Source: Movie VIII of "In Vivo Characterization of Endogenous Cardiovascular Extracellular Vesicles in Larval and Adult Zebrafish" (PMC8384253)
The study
The authors use transgenic zebrafish with membrane-tethered fluorophores to label extracellular vesicles (EVs) according to the cell type that made them, and image them in living, anaesthetised fish.

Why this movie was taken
It allows labelled particles in the pericardial space to be compared with injected synthetic ones in larvae 3 days post-fertilization. Two panels, both with a greyscale, apparently transmitted-light, background. Left: red, probably mCherry on cardiomyocyte membranes and their EVs (myl7:HRAS-mCherry). Right: green ventricle, probably cardiomyocyte GFP (myl7:GFP); magenta, probably Cy5 in the injected synthetic nanoparticles (about 50 nm). Opening labels mark ventricle, pericardial space and pericardial wall (dashed magenta line, an annotation). Scale bars 10 µm. Each panel has its own clock from 0.00 s; in the last usable frame they read 5.20 s (left) and 12.96 s (right), so do not assume matched times.

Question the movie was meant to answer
How do the labelled particles in the pericardial space behave over time, and how does this compare with injected synthetic nanoparticles?

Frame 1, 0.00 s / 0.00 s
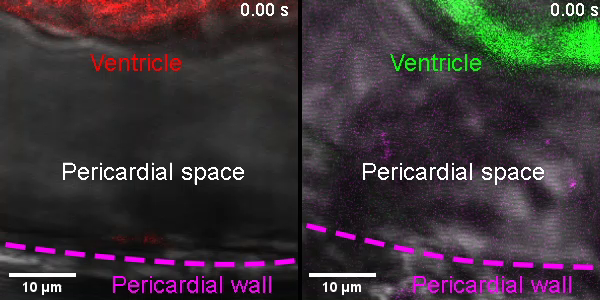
The beating ventricle of a 3-day zebrafish larva sits in a fluid-filled pericardial space, bounded on the far side by the pericardial wall. The heart at this age has a thin muscle wall and typically beats two to three times a second, so each contraction should push and pull the surrounding fluid. Cardiomyocytes also shed extracellular vesicles; HRAS anchors mCherry to their membrane, so released vesicles should carry the label into the fluid. Injected nanoparticles of about 50 nm provide an inert comparison: if they move as the vesicles do, heartbeat-driven flow and diffusion could suffice to explain the motion.

At the start, mCherry marks the ventricular myocardium, and roughly 30 µm of fluid separates it from the wall. The mid-space fluid shows no distinct mCherry particle, but a faint, stretched patch lies just inside the wall, possibly vesicles smeared by movement during scanning, or labelled material attached there. In the injected larva, GFP outlines the ventricle's curved muscle wall, while a few Cy5 spots, one drawn out into a streak, lie within the pericardial space. Particles this small are below the resolution limit, so each spot may be one particle or a cluster. A single frame cannot show whether any are moving or what phase of the beat each heart is in.

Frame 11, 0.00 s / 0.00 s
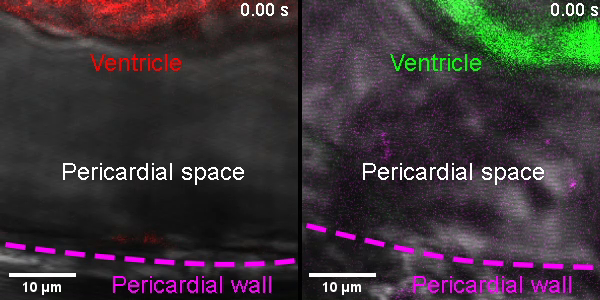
No biological time has passed: both clocks still read 0.00 s, and the ventricles, the mCherry patch near the pericardial wall and every Cy5 spot keep their positions and shapes, so this is the opening image held for its labels. The stillness therefore says nothing about whether the vesicles or nanoparticles are anchored or free, or whether the hearts are beating. A contracting ventricle would shift its wall within a fraction of a second, and a free 50 nm particle would diffuse a few micrometres in a second in watery fluid, even without flow.

The test comes once the clocks advance. Material attached to the pericardial wall should stay with it, moving only as the wall moves, whereas suspended particles should wander or be swept back and forth with each beat.

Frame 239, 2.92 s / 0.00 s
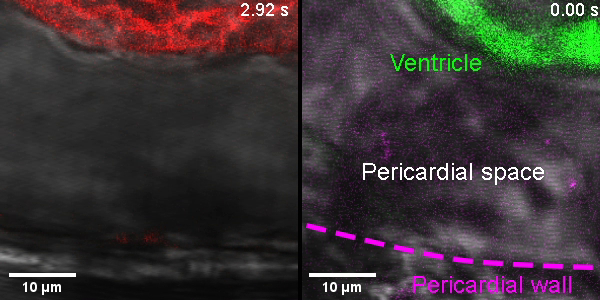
A cardiomyocyte vesicle is travelling through the pericardial fluid, and it comes into view in step with the heartbeat. The ventricle beats about three times a second: within about 40 ms of filling the myocardium swings 10 µm or more toward the pericardial wall and thins around an open lumen, then thickens and withdraws more slowly as it ejects. At nearly every beat from 0.34 to 2.64 s a compact mCherry spot, which the authors mark as an EV at 0.98 s, shows in mid-space only while the myocardium is withdrawn. It is lost during filling, probably because displaced fluid carries it out of the optical plane.

If this is one vesicle, it advances about 15 µm along the space, roughly parallel to the wall, between 0.94 and 2.64 s, or 2–5 µm per beat. It jumps about 6 µm within 60 ms as filling begins near 1.0 s and is back near the slow track at the next beat. That fits to-and-fro flow with a net current; heartbeat-generated pericardial flow is known in zebrafish [PMC7754311].

The mCherry clusters beside the pericardial wall keep their place, so they are probably attached or taken up there, though tissue autofluorescence is possible. The nanoparticle recording remains at 0.00 s.

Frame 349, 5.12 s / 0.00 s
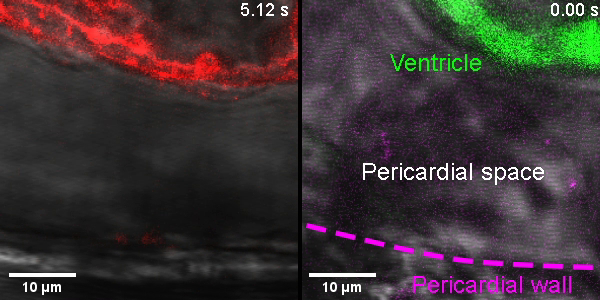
The free vesicle keeps drifting along the pericardial space in the same direction, while the mCherry clusters beside the wall stay where they were. Over about seven more beats a faint-to-bright mCherry spot shows near the withdrawn phase of nearly every cycle and moves about 16 µm between 3.32 and 5.00 s, close to 9 µm/s, nearing the far side of the imaged space. The path continues the earlier one and scatters by only about 1 µm around a steady drift, so flow explains it better than diffusion; identity is inferred from that continuity.

The wall-side clusters have neither moved nor grown over about 15 beats, which strengthens attachment, uptake or fixed autofluorescence there over suspension in the fluid. In the latest cycle the myocardium withdraws over about 240 ms and then refills within about 80 ms, travelling roughly 15 µm.

A flat bulge about 9 µm wide sits on the outer heart surface and holds an mCherry speck at 3.80 and 4.48 s, so the speck rides with the heart. An epicardial cell that has taken up vesicles is possible, since epicardial cells cover parts of the ventricle by about 74 h [PMC4048602]; a pinched fold of myocardium is another. mCherry-rimmed profiles about 4 µm across bulge into the lumen and return each beat, perhaps early trabeculae. The nanoparticle clock has not started.

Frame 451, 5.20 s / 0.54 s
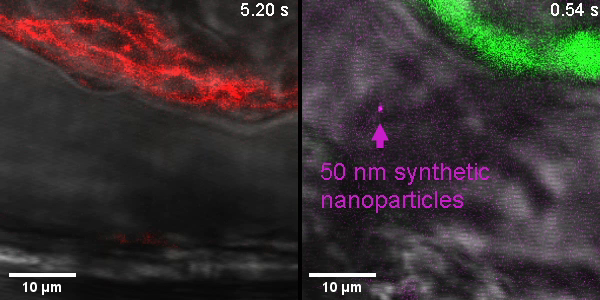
The synthetic nanoparticles are mobile in the pericardial fluid, as the mCherry vesicle was in the other larva. One Cy5 spot shows at 0.27 s, 4–5 µm from either of the two seen at the start; at 0.54 s that side is empty and a compact spot, marked by the authors, lies on the opposite side, about 4–5 µm from the opening streak. Such steps could be diffusion, flow or different particles crossing the plane, and the streak fits a particle moving while it was scanned.

The GFP ventricle has shifted by only about 1 µm. At one image per 0.27 s its beat is too sparsely sampled to tell a weak beat from similar phases, so I cannot yet credit heartbeat-driven flow here.

In the other larva the myocardium completes one more filling, swinging about 6 µm outward by 5.16 s and already withdrawing about 3 µm by 5.20 s, with a speck again visible in the bulge on its outer surface. That recording now ends. The vesicle carried across mid-space is the matched comparison for these particles; the fixed wall clusters are not, because they may be attached or may not be vesicles at all.

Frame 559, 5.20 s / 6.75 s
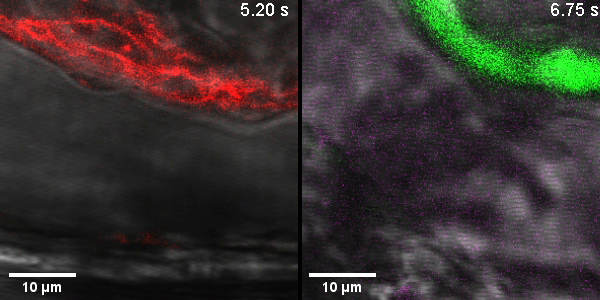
Two injected nanoparticles, or small clusters of them, linger in the pericardial fluid for seconds rather than being replaced at each image. On the ventricle's side a Cy5 spot recurs in most images from 0.81 to 6.48 s, jittering by 1–3 µm per 0.27 s while its mean position drifts a few micrometres toward the heart. On the opposite side another is seen in nearly every image from 1.89 to 6.48 s: it hovers within a few micrometres until 5.4 s, then runs about 8 µm toward the edge of the imaged space by 6.48 s.

Single steps of that size fit free 50 nm particles in watery fluid, but the jitter does not add up. Over 3 s the heart-side spot is displaced by about 4 µm, where free diffusion predicts nearer 11 µm and loss from a thin plane. Larger clusters, more viscous fluid or back-and-forth flow would fit better. The different paths rule out one uniform current.

The GFP myocardium does move: it sits slightly outward about every third image, as expected when a regular beat is sampled too slowly, and swings 2–3 µm outward at 6.75 s, its fullest position yet. No distinct spot is visible in that image, so filling may carry the particles out of plane.

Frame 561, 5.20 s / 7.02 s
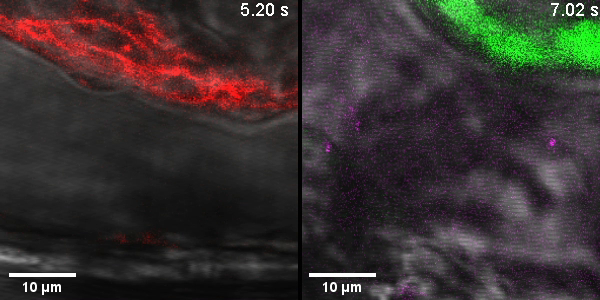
Both nanoparticles come back into the optical plane as the ventricle withdraws. The GFP myocardium moves 3–4 µm inward within 0.27 s while the surrounding tissue stays put, and a compact Cy5 spot returns about 11 µm from the ventricle, roughly 3 µm from its 6.48 s position. On the opposite side a spot reappears less than 2 µm from where the other was last seen, beside a fainter patch spread over about 3 µm, possibly another particle that moved during scanning or is out of focus.

Return to nearly the same places suggests the same particles, briefly lifted out of focus by filling and brought back by emptying, much as the mCherry vesicle showed only while its ventricle was withdrawn. One such pairing can still be chance, and free diffusion over 0.54 s could move a particle this far in the plane.

A diffuse Cy5 patch in the tissue far from the heart persists through both images. It could be retained nanoparticles or background fluorescence.

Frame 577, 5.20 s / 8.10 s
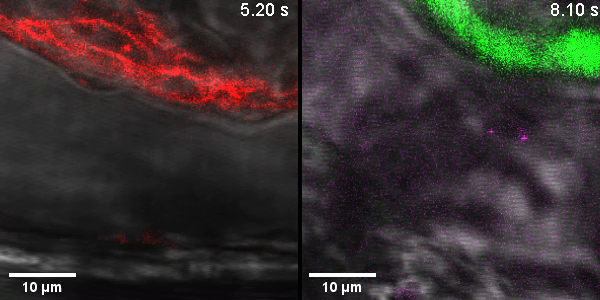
The heart-side nanoparticle keeps slipping in and out of the optical plane without leaving the neighbourhood. Its Cy5 spot shifts almost 4 µm by 7.29 s, vanishes at 7.56 s, reappears at 7.83 s about 1 µm away, then moves nearly 2 µm by 8.10 s, for a net shift of about 4 µm in 1.1 s. Alone, that lies within what free 50 nm particles can do, but together with the seconds-long track before it, a slower cluster or flow that returns each beat is more likely. A faint neighbour seen at 7.29 s shows again at 8.10 s about 1 µm away. On the opposite side the weak Cy5 spot shifts about 1 µm the other way before fading, so flow, if it carries them, differs across the space.

The GFP myocardium moves outward about 1 µm by 7.56 s, draws in slightly at 7.83 s and returns by 8.10 s. These small changes resolve no full beat, and the 7.56 s loss shows that a particle can vanish without extreme filling. The diffuse tissue patch stays in place, but retained particles and background remain indistinguishable.

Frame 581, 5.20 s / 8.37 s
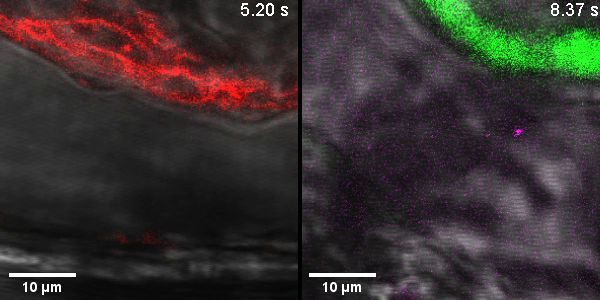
The nanoparticles nearest the ventricle are still mobile, but over this 0.27 s they move less than in most earlier steps. The brighter Cy5 spot shifts about 1.2 µm, partly toward the ventricle, while its faint neighbour dims, probably as it leaves focus, and shifts about 0.7 µm, slightly away from it. If these are the same two particles, they share a small sideways drift but diverge along the other axis, which fits weak local flow plus individual diffusion.

Free 50 nm particles in watery fluid would more often move about 3 µm in the plane in this time. One pair of short steps can be chance, but it agrees with the slow spread of the longer track, which clustering, more viscous fluid or a loose tether could explain. The GFP myocardium shifts by less than about 0.5 µm, so this step gives no evidence of heartbeat-driven transport. The frozen mCherry recording adds nothing.

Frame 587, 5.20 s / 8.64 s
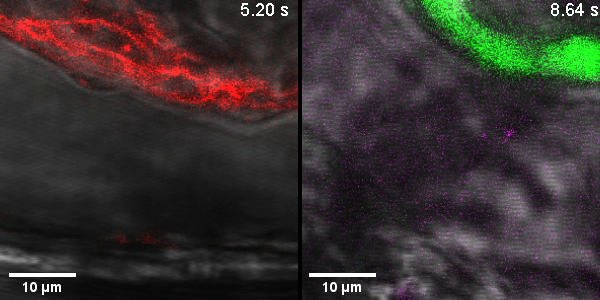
The nanoparticles nearest the ventricle are moving again, but the steps stay short. The brighter Cy5 spot shifts about 1.4 µm, mostly along the heart surface, and dims into a diffuse halo, probably because it is leaving the focal plane. Its faint neighbour shifts about 0.7 µm in the same direction, so the gap between them narrows by under 1 µm. The tissue background stays still, so the fish itself is not drifting.

A shared sideways shift with unequal steps fits weak local flow plus individual diffusion. However, a second consecutive pair of short steps makes chance a poorer explanation for freely diffusing single 50 nm particles. Clusters or more viscous fluid are now more plausible, though tracking only spots that stay in focus favours slow ones.

The GFP myocardium bulges outward by about 0.5–1 µm and thins between its two thicker regions, possibly stretched by filling. One sample cannot establish that, or link it to the particles' drift, which runs along the wall rather than away from it.

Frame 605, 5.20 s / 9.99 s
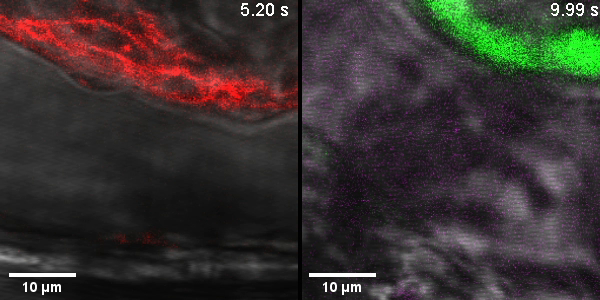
The nanoparticle near the ventricle is swung back and forth along the heart surface, making little lasting progress. If the bright Cy5 spot is one particle, its steps every 0.27 s from 8.64 to 9.72 s are about 2.1, 2.6, 3.1 and 1.8 µm, close to those of free 50 nm particles. Yet it repeatedly doubles back and ends only about 3 µm away, where free diffusion would typically carry it nearer 7 µm. Over the track since the start, its mean drift toward the heart is only about 1 µm/s. Reversing steps with slow net drift fit oscillating flow, or a loose tether, better than free wandering, though this short run alone could be chance. By 9.99 s it has disappeared, probably out of the optical plane. Its faint neighbour reappears at 9.18 s with the gap widened by about 2 µm, so the two do not move as one.

The GFP myocardium bulges slightly outward by 9.45 s and then withdraws 1–1.5 µm by 9.72 s; the bright particle moves away from and then toward the heart over those same steps. Fluid displaced by the wall could drive this, but the beat remains undersampled.

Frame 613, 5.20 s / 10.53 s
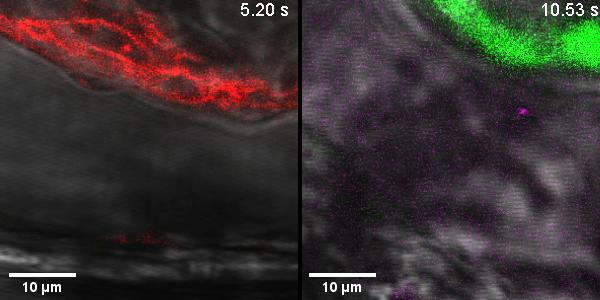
A nanoparticle returns near its last position as the ventricle withdraws. No distinct Cy5 spot lies near the heart at 9.99 or 10.26 s, then a compact one appears at 10.53 s, about 6 µm from the ventricle and only 1.5 µm or so from where the bright spot was last seen at 9.72 s. A free 50 nm particle would typically diffuse about 5–6 µm in the plane in that time, so a slow or recirculated particle is the simpler reading, though a new arrival cannot be excluded.

The ventricle is clearly moving here. Its thick GFP region swings 2–3 µm outward by 10.26 s and withdraws about 3 µm by 10.53 s, while the surrounding tissue stays put. That is consistent with filling then contraction, though not necessarily within one beat at this sampling.

The same pairing occurred earlier: particles were absent at the fullest wall position, at 6.75 s, and back at 7.02 s. Two cases make heartbeat-driven flow through the plane more plausible, although the particle was already gone at 9.99 s, before this swing. The diffuse Cy5 patch in tissue far from the heart persists.

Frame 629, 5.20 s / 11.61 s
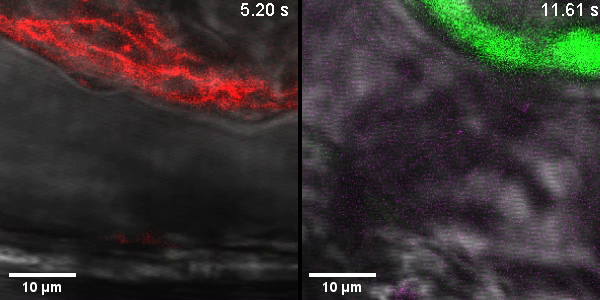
The bright nanoparticle leaves the optical plane within 0.27 s. A faint Cy5 haze then shows at 11.61 s, less than 1 µm from where the particle last lay. That could be the same particle returning, but a free 50 nm particle would typically diffuse 4–5 µm along each axis in this 1.1 s, so slow clustering, a loose tether, recurring flow or a second particle are all possible.

A much weaker Cy5 speck, about 10 µm from that site, shows in all four images from 10.80 to 11.61 s and shifts only about 0.5–0.7 µm per image, against roughly 3 µm expected for a freely diffusing 50 nm particle. It lies near the line along which the faint neighbour had been drifting, so it may be that particle, now slow or lightly held. Recurrence in four images makes detector noise unlikely.

The GFP myocardium moves outward by about 1 µm between 10.53 and 11.07 s, then stays within roughly 0.5 µm. Images this sparse may be catching similar beat phases, so this does not show that the heart has paused.

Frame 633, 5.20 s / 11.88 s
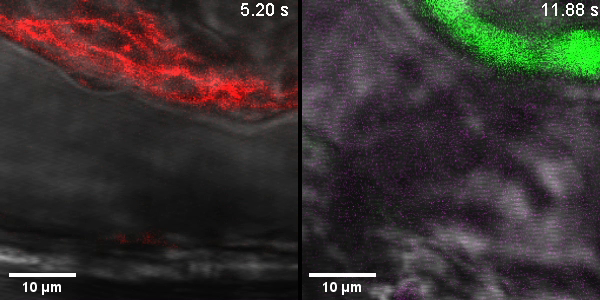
The nanoparticles near the ventricle have again gone out of view, so neither can be called firmly held. The weak Cy5 speck that had barely shifted from 10.80 to 11.61 s is no longer distinct at 11.88 s. A tethered particle in focus should have persisted, so it was more likely a slow particle or cluster that left the optical plane. The haze nearer the heart also fades almost to background, as expected if its particle moved further out of focus. Bleaching is possible too, but particles have repeatedly disappeared and reappeared here.

The GFP myocardium moves outward by only about 0.5 µm at most, too little at this sampling to identify filling or link to the losses. The diffuse Cy5 patch in the tissue far from the heart stays, still either retained particles or background. It remains the only persistent Cy5 signal.

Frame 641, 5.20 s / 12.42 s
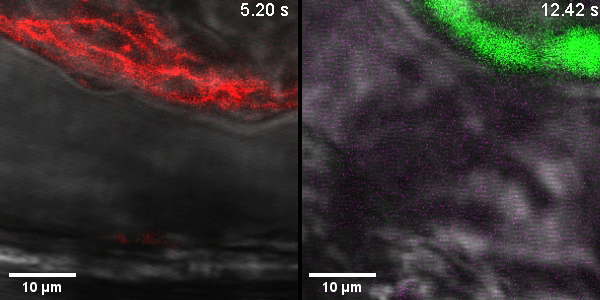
The fluid near the ventricle stays empty of distinct nanoparticles at 12.15 and 12.42 s. With 11.88 s, that makes three images in a row without a clear Cy5 spot, and the haze that had been fading has not recovered. Particles that drift and swing through a thin optical plane should sometimes leave it empty, and the absence counts somewhat against a tether holding one near the site where spots kept returning. Bleaching, or a particle resting out of focus, remains possible.

The GFP myocardium shifts 0.5–1 µm outward at 12.15 s and back by 12.42 s. The stretch between its two thicker regions looks thinner at 12.15 s and partly recovers, which could be slight stretching or a change in the plane crossed. Small outward positions have recurred about every third image for much of the recording, so this is probably a beat glimpsed at a repeating phase. The diffuse Cy5 patch in tissue keeps its place but looks weaker, so whether it is retained particles or background is still open.

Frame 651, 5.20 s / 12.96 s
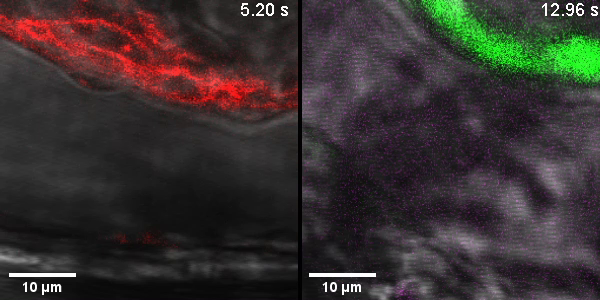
The fluid near the ventricle remains free of distinct nanoparticles at 12.69 and 12.96 s, making five images in a row, about 1.1 s, without a clear Cy5 spot. The diffuse Cy5 patch in the tissue is at least as bright as at 12.42 s, so its earlier weakening was probably fluctuation. That makes general bleaching a poorer explanation for the empty fluid than sparse particles carried or diffusing out of the plane.

The GFP myocardium hardly moves until 12.69 s, then its thick region shifts outward about 1 µm by 12.96 s, its inner edge moving too, three images after the last outward position. The wall is therefore displaced rather than simply thickening, probably at a recurring phase of the beat, and no particle is there to report any flow.

Overall, nanoparticles and the free cardiomyocyte vesicle are both mobile in pericardial fluid. The vesicle was carried about 37 µm along the space, visible while the ventricle was withdrawn, whereas the nanoparticle near the heart swung by a few micrometres and drifted slowly. Only the mCherry clusters beside the wall, over about 15 beats, and the Cy5 tissue patch stayed put, and neither is proven to be retained particles.

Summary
The ventricle beats inside a fluid-filled pericardial space, and the particles suspended there are carried by that fluid. Over 5.20 s the mCherry myocardium makes 16 outward swings at a regular 0.34 s interval, about 3 per second. It swings outward within about 40–80 ms, then withdraws over about 240 ms, as expected for rapid filling and slower ejection. A cardiomyocyte vesicle, marked by the authors at 0.98 s, shows in mid-space in nearly every beat from 0.34 to 5.00 s, only while the myocardium is withdrawn or just starting to refill. If it is one vesicle, it travels about 37 µm along the space from 0.94 s, close to 9 µm/s. The mCherry clusters beside the pericardial wall hold their place throughout.

In the other larva, two Cy5 spots are followed for seconds, jittering 1–4 µm per 0.27 s. The one near the heart drifts slowly toward it from 0.81 to 10.53 s; the other hovers, then runs to the edge of the imaged space by 6.48 s. No Cy5 spot is distinct from 11.88 to 12.96 s. The GFP ventricle moves, but its beat is undersampled.

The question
Both labelled vesicles and synthetic nanoparticles are mobile in pericardial fluid. The vesicle's motion is directed and tied to the beat: it is lost at each filling and advances 2–5 µm per beat, scattering only about 1 µm around a steady drift. Heartbeat-driven flow therefore explains it better than diffusion, in line with the pericardial flow known to carry proepicardial cells in zebrafish [PMC7754311]. In another recording from the same study, many cardiomyocyte particles likewise swing to and fro with each beat while drifting. The nanoparticles also double back, vanish at the two fullest ventricular positions (6.75 and 10.26 s) and return as the wall withdraws, so inert particles can behave similarly. They drift more slowly, about 1 µm/s near the heart, but larva, site and frame rate differ, so this is not evidence for a vesicle-specific mechanism. Neither release nor capture of vesicles was seen.

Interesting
First, the heart-side nanoparticle spreads far less than free 50 nm particles should: about 4 µm over 3 s, against nearly 12 µm. Its wobble of about 1 µm along the heart surface fits a period near 0.39 s, one of the beat periods allowed by the undersampled GFP wall. Confidence is moderate for slow spread and low for beat-locking. Clusters, viscous fluid or returning flow could all contribute; faster imaging in beating and stopped hearts would separate them.

Second, an mCherry speck rides inside a flat bulge on the outer heart surface and recurs over several beats (1.48 to 5.20 s). It could be a vesicle taken up by an epicardial cell, since such cells are on the ventricle by 74 h [PMC4048602]. Confidence is low; a tcf21 reporter would test it.

Third, the fixed mCherry clusters at the wall and a diffuse Cy5 patch in tissue beyond it could be retained vesicles and nanoparticles, or background fluorescence. Confidence is low; unlabelled and uninjected controls are needed.

Fourth, mCherry-rimmed profiles about 4 µm across bulge into the lumen and return each beat. They may be early trabeculae, which start to form around 60 h and need Nrg2a [PMC5477525]. Confidence is moderate that they are anchored, low on identity.

